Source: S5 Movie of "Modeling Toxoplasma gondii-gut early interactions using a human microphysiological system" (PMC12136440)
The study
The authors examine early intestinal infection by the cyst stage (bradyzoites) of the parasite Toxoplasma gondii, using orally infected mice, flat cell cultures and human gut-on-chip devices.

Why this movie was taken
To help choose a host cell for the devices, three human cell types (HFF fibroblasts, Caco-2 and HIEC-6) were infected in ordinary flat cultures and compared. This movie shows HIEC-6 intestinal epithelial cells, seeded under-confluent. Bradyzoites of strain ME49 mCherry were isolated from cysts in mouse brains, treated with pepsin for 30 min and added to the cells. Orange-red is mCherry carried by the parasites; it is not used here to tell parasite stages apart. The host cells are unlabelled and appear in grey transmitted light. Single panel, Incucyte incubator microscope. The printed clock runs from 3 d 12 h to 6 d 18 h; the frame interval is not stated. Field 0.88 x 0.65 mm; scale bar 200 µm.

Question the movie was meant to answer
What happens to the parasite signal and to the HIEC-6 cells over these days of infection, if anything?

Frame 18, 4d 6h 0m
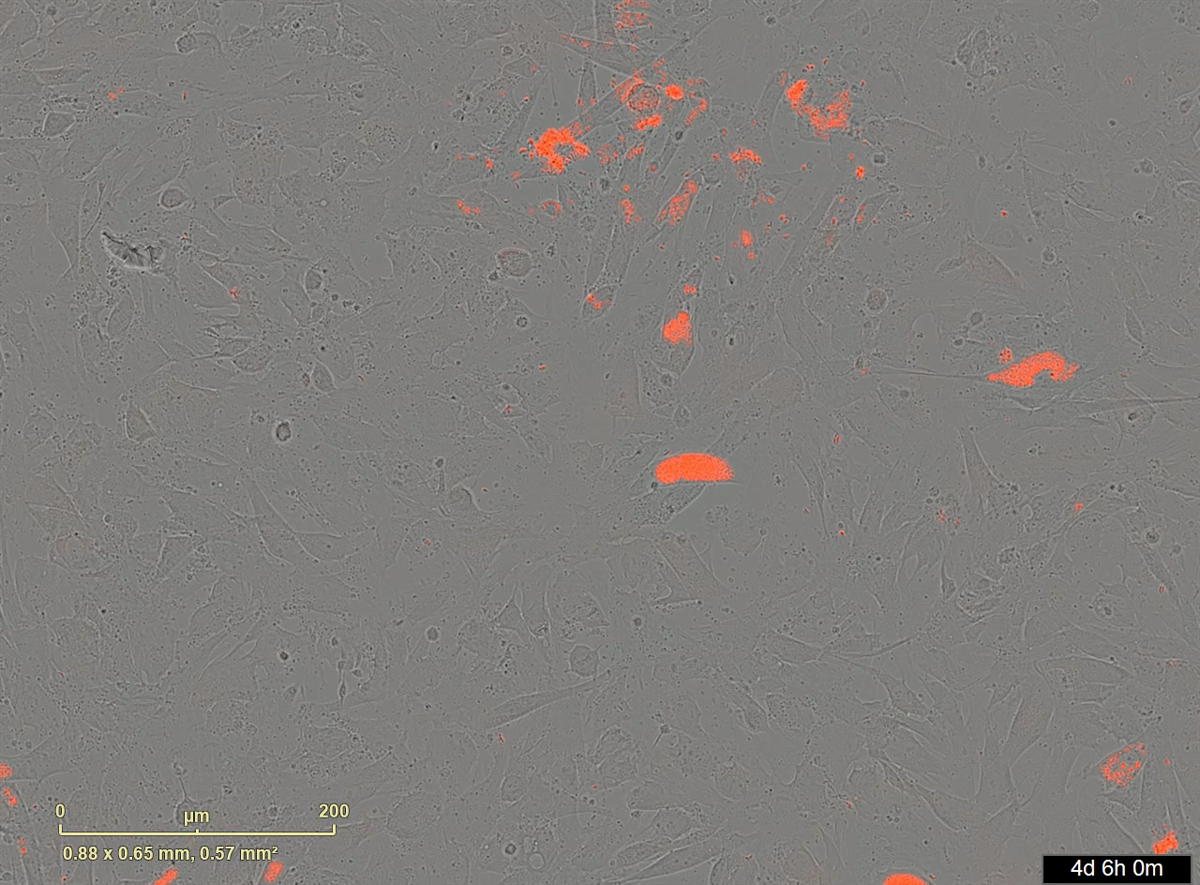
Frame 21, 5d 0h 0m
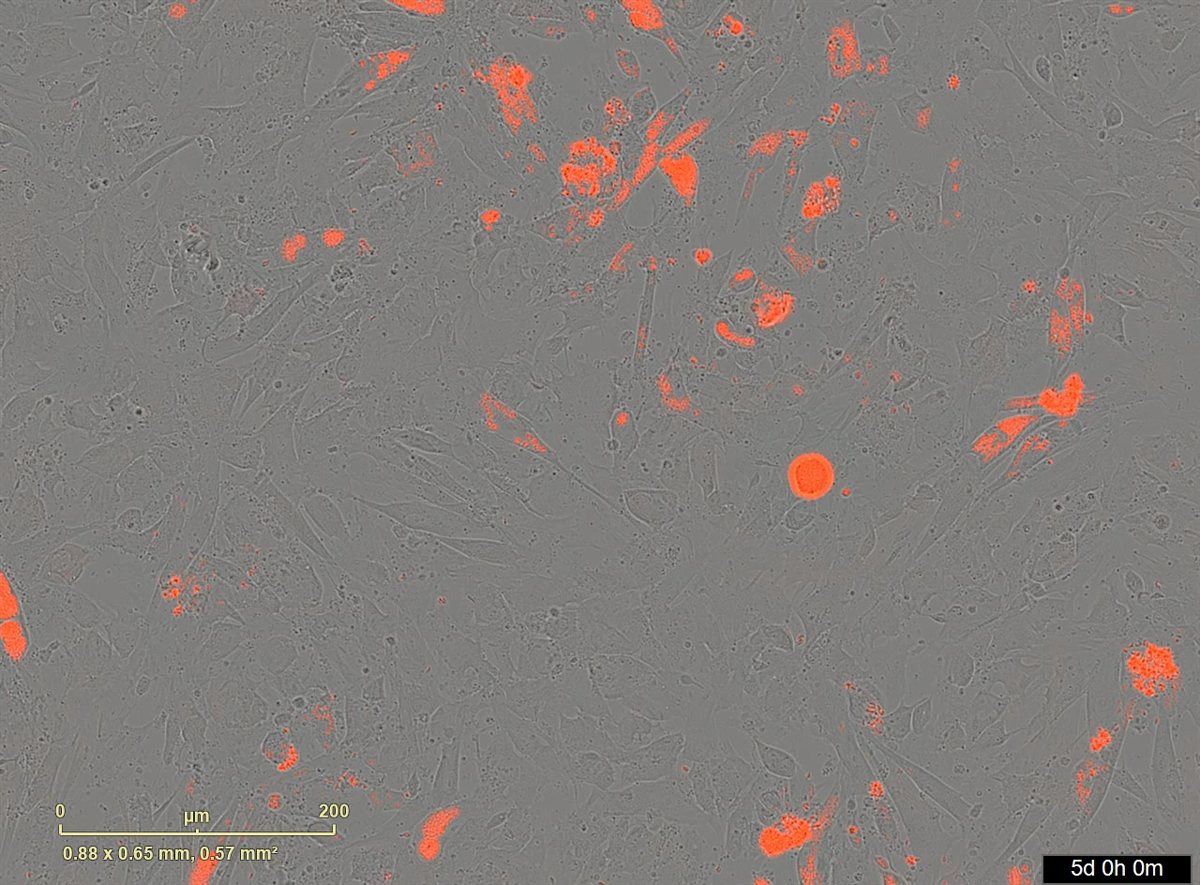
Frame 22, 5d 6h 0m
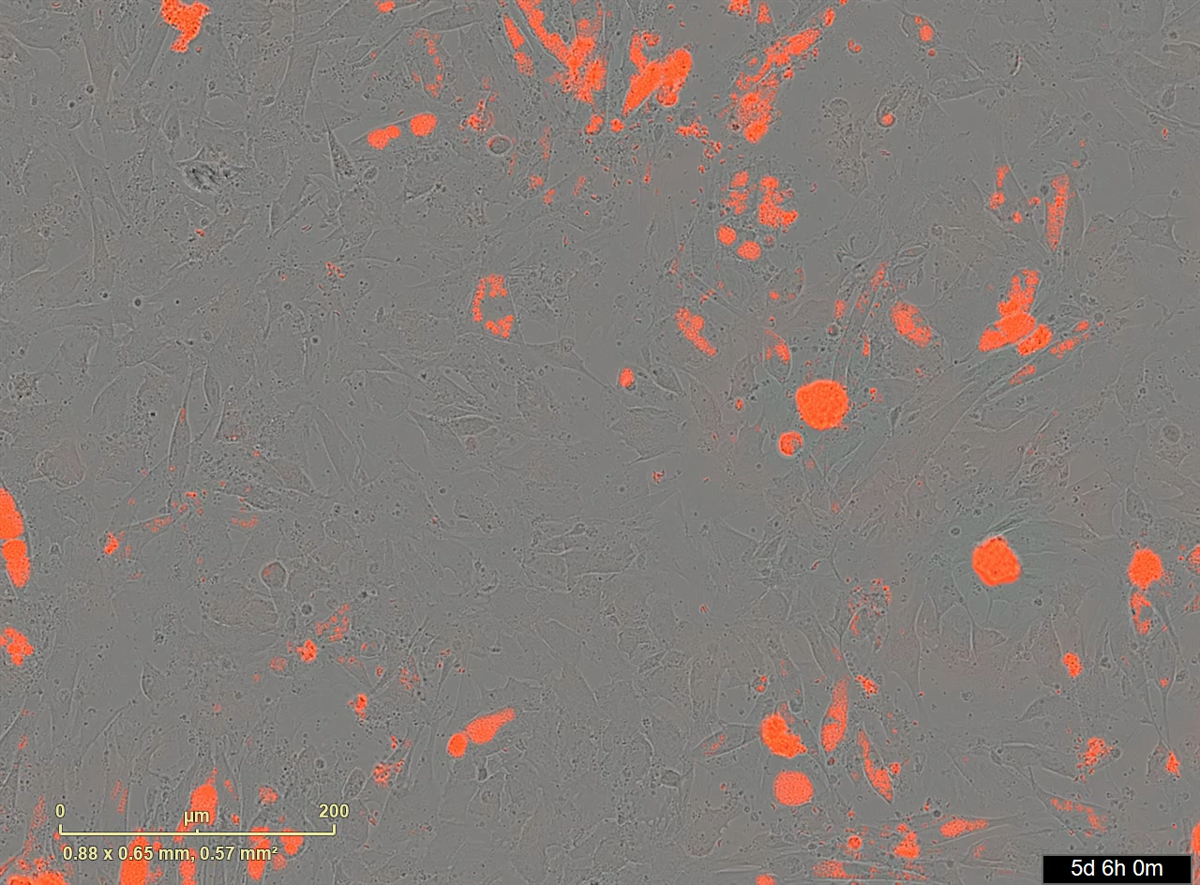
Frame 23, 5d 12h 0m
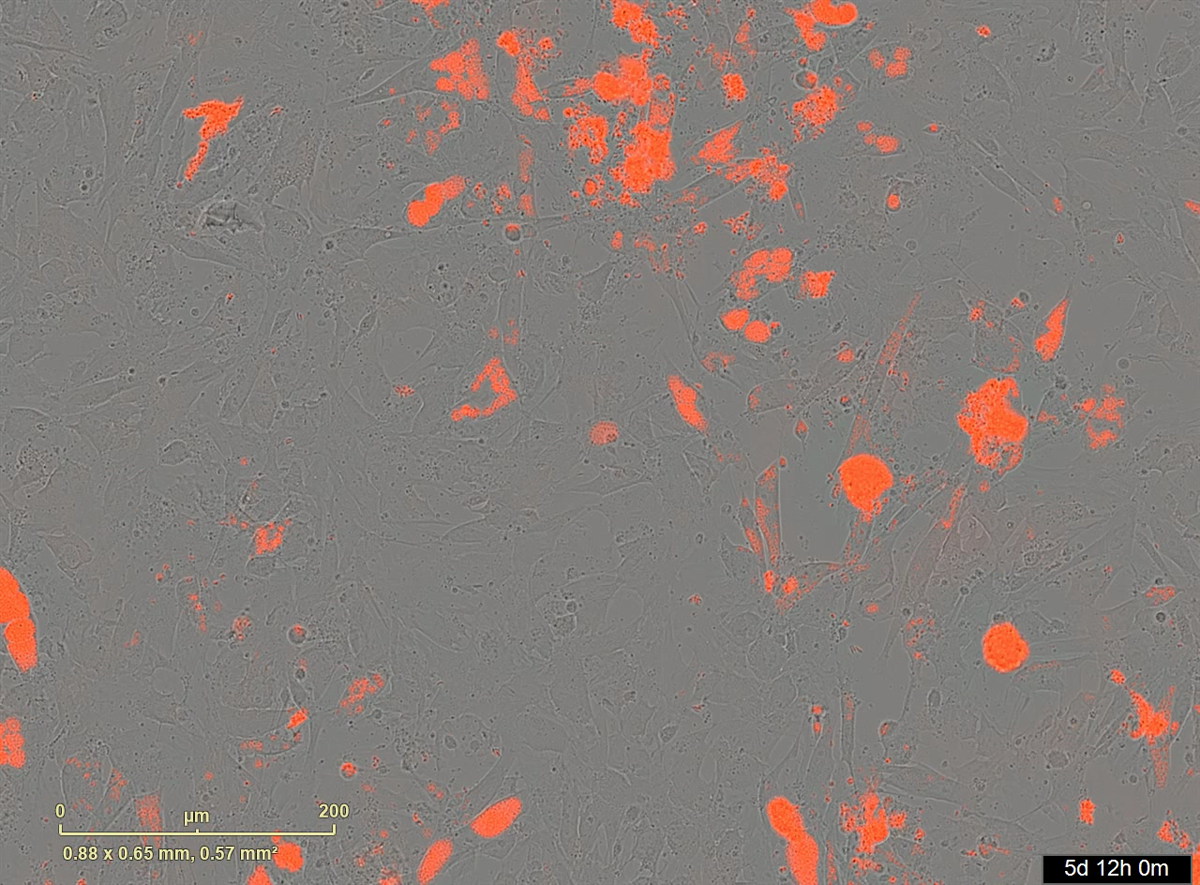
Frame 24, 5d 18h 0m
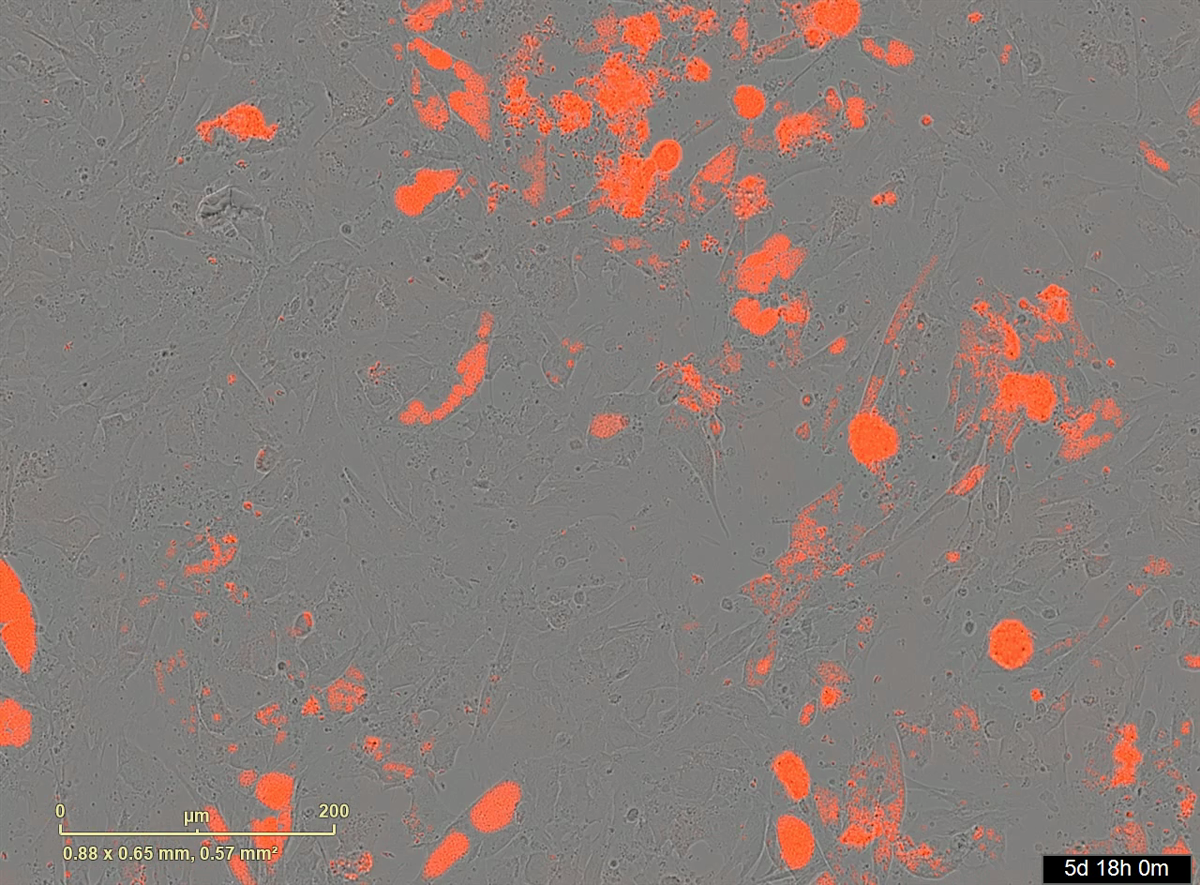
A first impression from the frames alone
Some fully packed hosts stay compact for a day or more while neighbours break up within six hours. Seen: the central host looks filled by 4d 6h, and a compact body at its inferred position is still there at 6d 18h, about 60 h later. A packed body at the left edge stays smooth for about a day. Other smooth hosts become grain clouds between consecutive frames. Known: tachyzoites commonly exit after about two days of growth, and bradyzoite-containing vacuoles can persist much longer. Inference: exit is delayed in certain hosts. Rounding could alter host signalling or tension, the parasites could have slowed or turned toward bradyzoites, or the host and parasites could be dead and merely hold mCherry.

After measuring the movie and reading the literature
Long-lived parasite-filled cell: probably normal timing
One human gut cell packed with Toxoplasma (1 of 1 that could be followed that long) stays a compact red body for about 60 hours, but it first grows and then sheds parasites from about midway, and its smooth phase is no longer than that of the one parasite pocket that could be followed to bursting in the fibroblast movie.

Toxoplasma multiplies inside a host cell until the cell breaks. The first reader saw some packed hosts stay compact for a day or more while neighbours dissolved within six hours, and inferred delayed exit.

The key comparison cannot be made. Among smooth bodies I could score 11 transitions: 7 stayed smooth, 2 changed, 2 were lost, and one of the changes is the central body itself. Too few for a distribution of lifetimes, and the test misses some visible cases.

Persistence is real for 1 of 1 body followed 60 h. After masking it out of the alignment, its steps are at most 60 px from frame 17, and from frame 19 no other compact body lies within 90 px of the predicted place. The early alignments are weak and the link from rod to ball (16>17) is insecure.

But compact does not mean intact. The area rises from 392 to 1279 um2 by frame 19; the body is nearly spherical at 21; from 23 grains spill and the outline roughens; by 27-28 it is a granular clump. Its smooth phase at full size is 24 h seen, less than 30 h. The left-edge pair is smooth for 18-24 h and spills at 25.

In the HFF movie one isolated vacuole grows smoothly for 54-60 h and bursts between frames 23 and 24. From a similar size it lasts 18-24 h. This is one body against one, in another cell type, but gives no sign of unusual delay. The paper's S10B also follows one vacuole for days, and published egress is about 50 h in flat and round hosts.

Three things count against a purely ordinary account. The central area does not rise over 19-22, and a second sphere holds 965-984 um2 over 22-24, whereas the HFF vacuole was still growing. That second sphere arrived already packed and by 26 was gone without a grain cloud, so it moved or detached and its rupture was never seen. And the central clump stays together about 30 h after first spilling. Rounding hides volume, and attachment, viability and parasite stage are not visible, so a pause on rounding is untested rather than excluded.

The source paper measures only total red area for HIEC-6; S9, cited in error for this comparison, is unrelated. I found no account of exit timing there.

Conclusion: persistence of one compact object is confirmed, a day-long smooth phase is confirmed for it and the edge pair, 60 h of intactness is wrong, and delayed exit is not supported. Most likely this is the normal lytic cycle watched from an early founder; interest is low.

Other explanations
1. Rounding or detachment lengthens the stay (about 15%). For: 2 rounded bodies with flat area for 12 h; the second arrives packed and vanishes without a cloud. Against: central body re-spreads at 18-19 and loses its sphere at 23-25; round infected Vero cells in collagen egress at about 50 h as in 2D. Test needed: volume, attachment and minute-scale imaging; cannot be run here.
2. Dead host holding mCherry (about 10% for the smooth phase; plausible for fr 26-28). For: granular clump that stays put. Against: moves and changes shape until 25. Test needed: membrane-integrity dye; absent.
3. Slowed or bradyzoite-turning parasites (about 5%). For: ME49EW from bradyzoites slows around day 7; bradyzoites fail to egress on agonists. Against: growth 16-19, spill from 23. Test needed: stage markers; absent.
4. Succession of hosts (about 5% for 18-28; about 25% for 16>17). Against: no alternative body within 90 px of prediction in 19-28. Residual steps up to 60 px leave it open.

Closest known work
Nearest: PMC6283583 (opened). Same: live Toxoplasma-filled round host cells, 9 h doubling, egress about 50 h in 2D and 3D. Differs: Vero cells, collagen, not from bradyzoites. Left as new: only the individual history of one HIEC-6 host, which is descriptive.
PMC10653814 (opened): ME49EW bradyzoites recrudescing in HFF, growth slows about day 7; fixed vacuole counts in the passages read.
PMC8683080 (opened): bradyzoites fail to egress on agonists; induced egress.
PMC10433743 (opened): host volume nearly doubles before rupture, rupture shown at 72 h; RH in CHO.
PMC12136440 (source, opened): one vacuole followed for days in HFF.
PMC5830472 (opened): searched words not found, no evidence taken.

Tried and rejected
Whole-frame phase correlation and grey patch matching failed (2-7 of 35 patches agree); blurred red-mask correlation was used and agreed with dark-speck correlation within about 10 px for 22-28, but not before frame 17. Automatic track lengths mix rupture with segmentation loss, and the strict smooth test has too few transitions (11) and missed the HFF oval in most frames: neither is used as a survival curve. Interior texture did not separate smooth from leaking phases. 00029.png duplicates the frame before it. Literature searches found no closer account of persistent unlysed hosts.

